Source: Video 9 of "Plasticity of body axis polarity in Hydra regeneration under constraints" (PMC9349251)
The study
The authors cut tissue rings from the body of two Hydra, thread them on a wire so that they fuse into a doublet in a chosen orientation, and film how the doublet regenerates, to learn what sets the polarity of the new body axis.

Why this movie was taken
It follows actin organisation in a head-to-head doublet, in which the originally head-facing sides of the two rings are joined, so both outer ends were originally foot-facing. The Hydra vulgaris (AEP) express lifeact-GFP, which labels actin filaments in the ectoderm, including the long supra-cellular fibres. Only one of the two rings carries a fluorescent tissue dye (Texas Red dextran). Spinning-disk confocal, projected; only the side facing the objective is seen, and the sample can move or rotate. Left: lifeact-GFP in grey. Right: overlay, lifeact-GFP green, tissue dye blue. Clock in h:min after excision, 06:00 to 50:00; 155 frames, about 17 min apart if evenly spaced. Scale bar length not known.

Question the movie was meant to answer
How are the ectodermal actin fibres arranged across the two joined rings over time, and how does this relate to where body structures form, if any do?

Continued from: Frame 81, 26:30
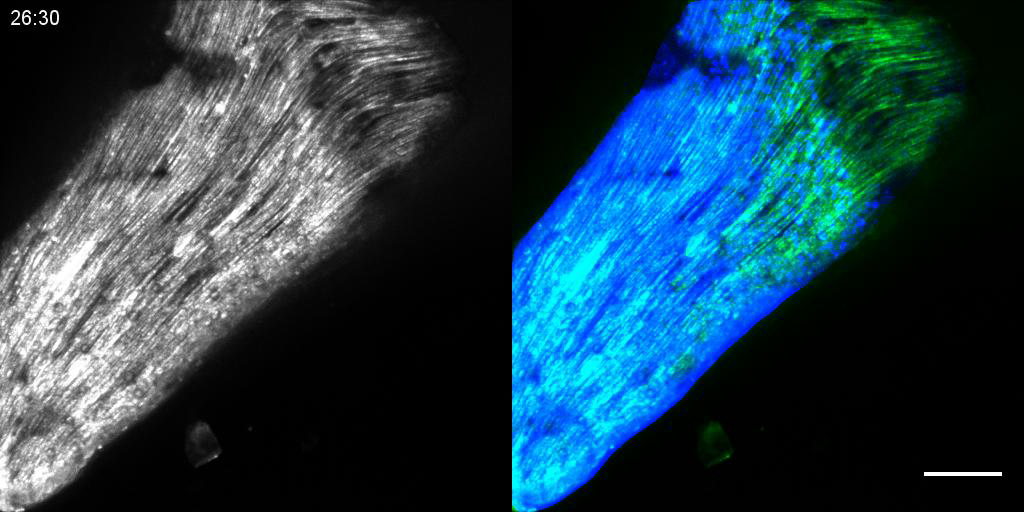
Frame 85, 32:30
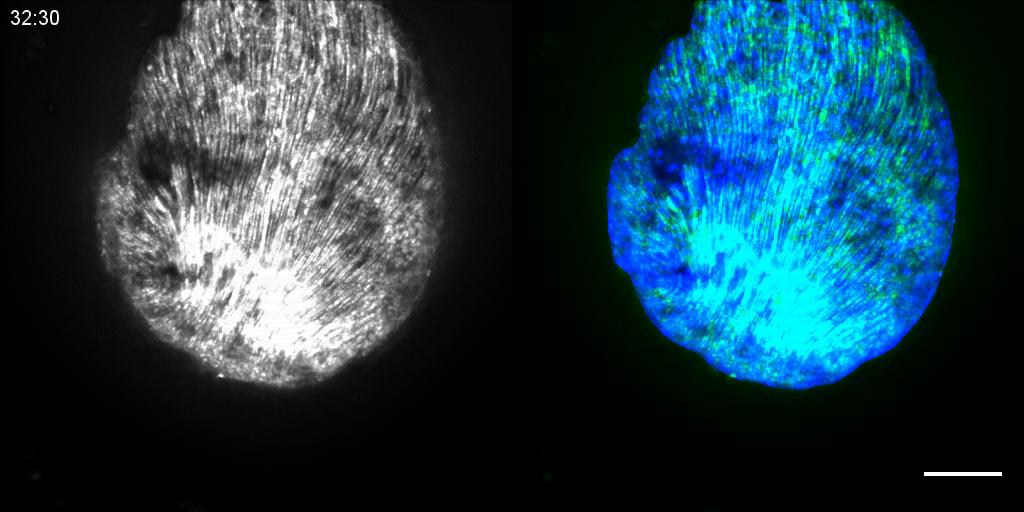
The side axis stays a distinct, muscle-driven column until 27:15. After a contraction at 26:45, its blunt tip comes into view at 27:00 without visible tentacles or mouth. By 27:15 it is shorter and broader, too quick for growth. Dyed-ring fibres still stream into it, with undyed tissue along one flank, so both rings contribute.

Recording then skips to 32:30, leaving the changes between unseen. The visible tissue is now compact and almost entirely dyed, and its ectodermal fibres fan toward a dense, lifeact-rich region near the rounded end, with a smaller convergence beside it. This is probably the dyed ring's outer end, where axial fibres gather around the closed opening; contraction or turning may add brightness. In other Hydra, fibres gather at both head and foot, so an originally foot-facing end suggests a future foot but does not prove one. With the side axis not identifiable, this could also be another contracted part of the body.

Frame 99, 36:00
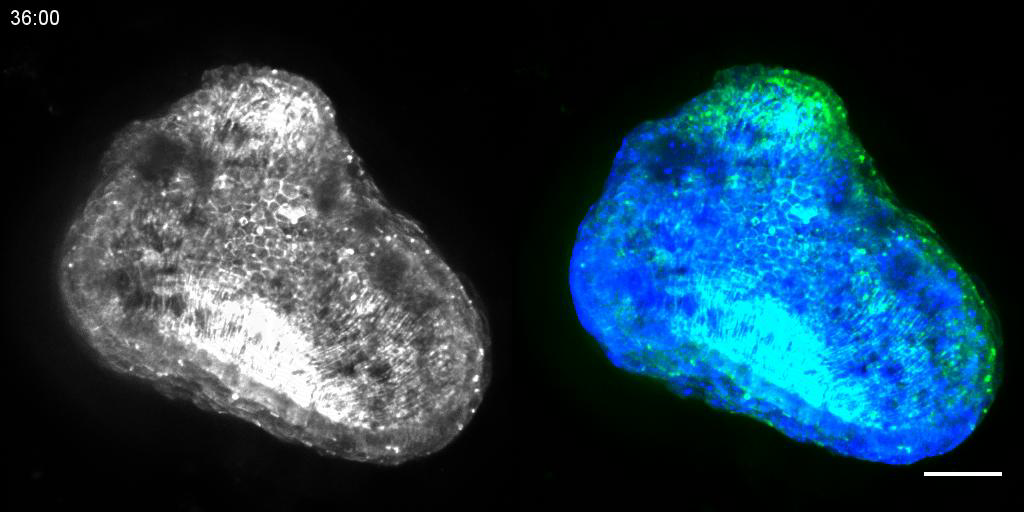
The dyed ring's outer end keeps one persistent fibre-gathering zone while the whole body works as muscle. It lengthens by 33:00, shortens and broadens by 33:45, partly re-extends, then contracts hard by 36:00. Through these reversals ectodermal fibres still run into the same lifeact-rich band, supporting a closed opening and possible foot site, though no foot structure is visible.

From 33:15 a blunt protrusion opposite the band carries undyed tissue at its tip and dyed tissue below. It is probably the side axis that I could not identify at 32:30. At 33:00 fibres curl around a small spot near its base, with a similar arc at 34:45. This might be a tentacle rudiment or just a fold; no tentacle or mouth is clear.

A dark spot among the converging fibres comes and goes: it is seen at 32:45, 33:15, 34:00-34:15, 35:00 (as a slit) and 35:30, and has closed between these views. In other regenerating Hydra, contractions stretch the tissue where fibres converge, and rupture holes reopen only at such sites, mostly but not always at the future head [PMC11925399]. A recurring opening or stretched spot is therefore likely here. Tissue dye dips in only some of these views, so a full hole is not proven. The honeycomb of cell borders at 36:00 probably reflects cortical actin brought into view by contraction, not fibre loss.

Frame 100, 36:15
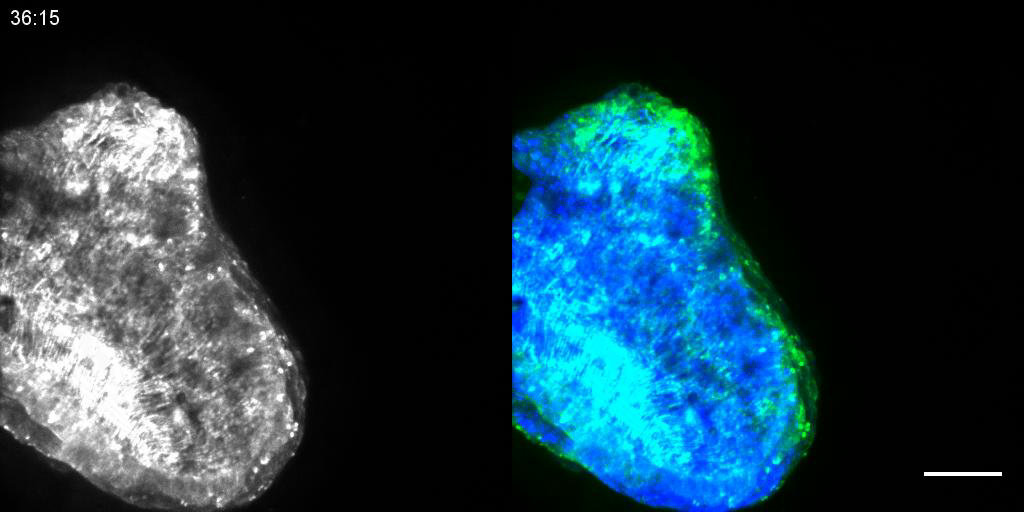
The dyed ring's fibre pattern and the probable side axis keep their relation to each other as the body shifts out of its hard contraction. The distance from the protrusion's tip to the fibre-gathering band stays within 2% of that at 36:00, so this part has not yet relaxed along its length. The shoulder beside the protrusion narrows by about a fifth, and more tissue shows beyond the band. A change this fast is muscular or a small turn, and the tissue drifts partly out of view, so the two cannot be separated.

The honeycomb of cell borders is gone, which fits my view that contraction had exposed cortical actin, although a shift in focal depth would do the same. Ectodermal fibres still run into the band, now shorter and more broken up, so this convergence again survives a change in muscle state.

The protrusion stands out more from the flank, with undyed tissue at its tip, a low crown of rounded cells there, and oblique, crossing fibres in its dyed part. A thin undyed rim continues down the flank, probably the other ring seen edge-on. No tentacle, mouth or foot is visible.

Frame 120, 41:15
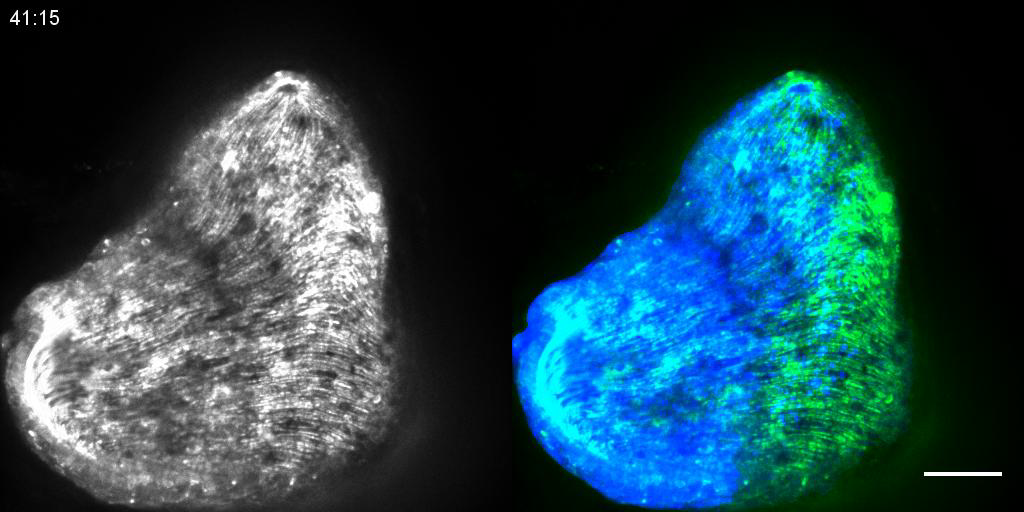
The side axis at the join now shows a head-like actin pattern: at its tip, ectodermal fibres radiate from one small focus with a dark centre, first clear at 40:15 and still there at 41:15. The dye border runs along the outgrowth, so both rings contribute. Aster-like fibre patterns mark the mouth, although the foot also gathers fibres [PMC11740953]. At the join, a head would fit both rings' memories, so I think a forming hypostome is likely.

The body slowly turns and drifts back into view, and some of the new clarity comes from that. By about 37:15 the crown of rounded cells has become a small nub, most prominent at 39:30 and gone from the outline by 40:00. Beside it, a corner with a lifeact-rich cap sharpens from about 38:15. At 40:00 fibres radiate from just under such a cap, so the capped corner, not the nub, is probably the present tip. The nub could be a tentacle rudiment turned away or a transient bulge.

Lower down, fibres run from the dyed outer end across the border into the undyed ring, while nearer the outgrowth they bend toward its tip. The outer end keeps its curved fibre-rich band, still only a candidate foot.

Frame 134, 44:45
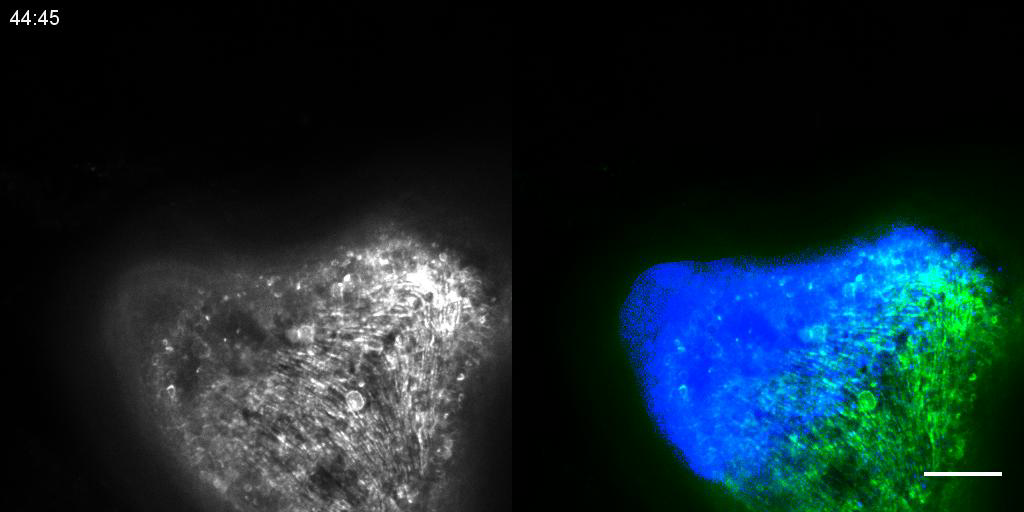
The regenerate now pulls as one Y-shaped muscular body, with the side axis at the join holding its place through each change of length. The tissue shortens and rounds at 43:00, then by 44:15 stretches along the dyed limb while the side axis stands out as a round column set off by a groove on its undyed flank. Changes this fast are muscular rather than growth. At 42:30 and 44:15 ectodermal fibres from both rings still gather at its tip, which keeps a forming hypostome likely, but no tentacles or open mouth show.

At 44:15 the dyed outer end narrows to a fibre-rich knob, a shape that better fits a future foot, though circumferential contraction alone could produce it.

By 44:45 the body has shifted and looks compact, probably through contraction plus turning; the dyed end is out of focus, so its dim lifeact is not actin loss. A round body that sat near the side axis's base remains near the border, so the lifeact-rich corner above it is probably the shortened side axis. Fibres from both rings still converge toward that corner.

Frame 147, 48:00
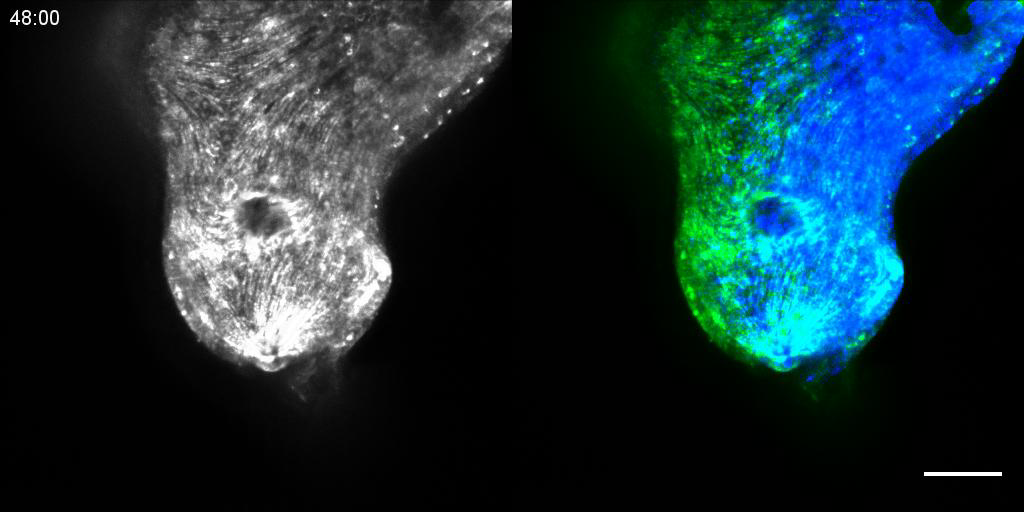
The side axis at the join is now very probably a head, with ectodermal actin organised around a tip and possible tentacle sites. By 45:45 the outgrowth has lengthened into a cone, and fibres from both limbs turn into it around a clear three-way junction at its base. After a brief contraction at 46:00 it stands out at 46:15 as a long column with a lifeact-rich arc over its tip. By 46:30 it has shortened again while the dyed limb rounds, then that limb stretches by 47:30. Reversals within 15 minutes are muscular rather than growth.

By 48:00 the whole tissue has swung around, exposing the tip, where fibres from both sides of the dye border radiate from a small nipple-like focus. This strengthens the hypostome reading, though no open mouth is visible. Behind it, a lifeact-rich rim and deflected fibres surround a dark disc, while a lifeact-rich bump projects from the dyed flank. In other Hydra, tentacles emerge in a ring below the hypostome, so these are probably two rudiments, one end-on and one in profile; the disc could instead be a local gap. Turning probably revealed them, so their onset is unknown.

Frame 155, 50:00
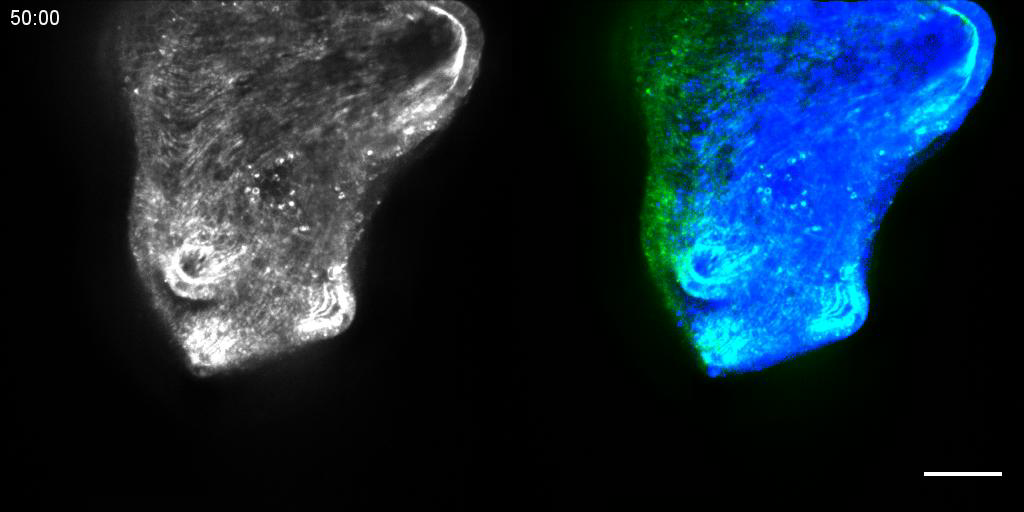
The side axis at the join is now convincingly a head, with two tentacle rudiments below a cone-shaped hypostome. At 48:15 fibres from both sides of the dye border radiate from a small dark-centred focus at the tip. At 48:30 that centre widens into a dark oval about a sixth of the scale bar across, and by 48:45 it is a point again. This is probably the mouth site stretching or briefly opening: in mature Hydra, pull from the converging fibres opens the mouth [PMC11925399].

Also at 48:30, a tapering projection with lengthwise fibres extends beyond the hypostome from behind; it is fainter at 48:45 and not visible by 49:00. Its ordered fibres make it living tissue, probably a third tentacle on the far side turning or shortening out of view, rather than shed material. The disc becomes a raised knob: by 50:00 curved actin bundles wrap it above a dark groove, and similar nested arcs fill the bump on the dyed flank. This argues against my alternative that the disc was a local gap. Turning adds to the change, so growth cannot be measured.

The dyed limb's outer end returns to view with a dense actin arc at its rim, still only a candidate foot. Overall, both rings keep their inherited fibre direction and bend toward a head at their joined head-facing sides, satisfying both polarity memories without either ring reversing.

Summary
Ectodermal epithelial cells link their basal actin into supra-cellular muscle fibres, which shorten the tissue and record its axis. At 06:00 the two rings had adhered, with inherited parallel fibres on each side and tangled actin and dark gaps between them. A cleft in the seam widened at 09:45-10:00 during repeated shape changes. Many bundles ran nearly in line across the dye border by 12:15-13:45, suggesting mechanical coupling. At 14:45 the dyed ring's outer end showed a clumped band, probably its closed opening. A disordered, lifeact-rich patch at the join, visible from about 16:30-17:30, gave way by 22:15 to an outgrowth made by both rings. It flattened during contraction at 22:45, stood out again at 23:00 with fibres turning into it, and persisted through later contractions, though 25:45-26:30 and 27:15-32:30 were not recorded. From 40:15 fibres converged on its tip. By 48:00-50:00 it carried a cone-shaped hypostome with a focus that widened briefly at 48:30, two probable tentacle rudiments and perhaps a third tentacle, convincingly a head. No foot was confirmed in view.

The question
The movie answers this partly, but clearly for the join. Both rings keep fibres parallel to their inherited axis. These first meet across a disordered seam (06:00), then run across much of it, while others bend into a side outgrowth above a three-way junction (23:00, 24:00, 45:45), as in budding Hydra [PMC5576072]. The head forms there, at the joined head-facing sides, with fibres radiating from its tip (40:15, 48:00, 48:15) and tentacle rudiments behind it (50:00). This satisfies both polarity memories without either ring reversing. The dyed outer end gathers fibres (36:00, 44:15) but remains only a candidate foot here; the undyed end was glimpsed at most as a cleft edge (25:45). The authors' legend reports a middle head and feet at both edges, which fits. One rotating sample cannot show whether fibre order causes head formation.

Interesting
1. The outgrowth rose from one disordered part of the join, although head-facing tissue met all around the seam, and the seam had gaped at 09:45-10:15 and 14:00. Local defects or strain might help select the organizer site; whether the gaps and the patch are the same place is unknown. Confidence is moderate for the sequence and low for causation, as the far side was hidden. Film lifeact with a Wnt3 reporter from several sides, and wound the seam at chosen places.

2. The fibre pattern and outgrowth returned after strong contractions (22:45-23:00). Cell junctions may hold the pattern, and repeated stretching may reinforce it. The recovery is fairly certain; reinforcement is a guess. Reversibly suppress contractions and compare fibre order and the timing of head formation.

3. A dark spot came and went where fibres converge on the dyed outer end (32:45-35:30). In other regenerates, ruptures recur at such foci, mostly at the future head [PMC11925399], so a recurring opening at a likely foot would be informative. Its recurrence is fairly certain; a full hole is not. Image both cell layers faster, with a dye filling the cavity.

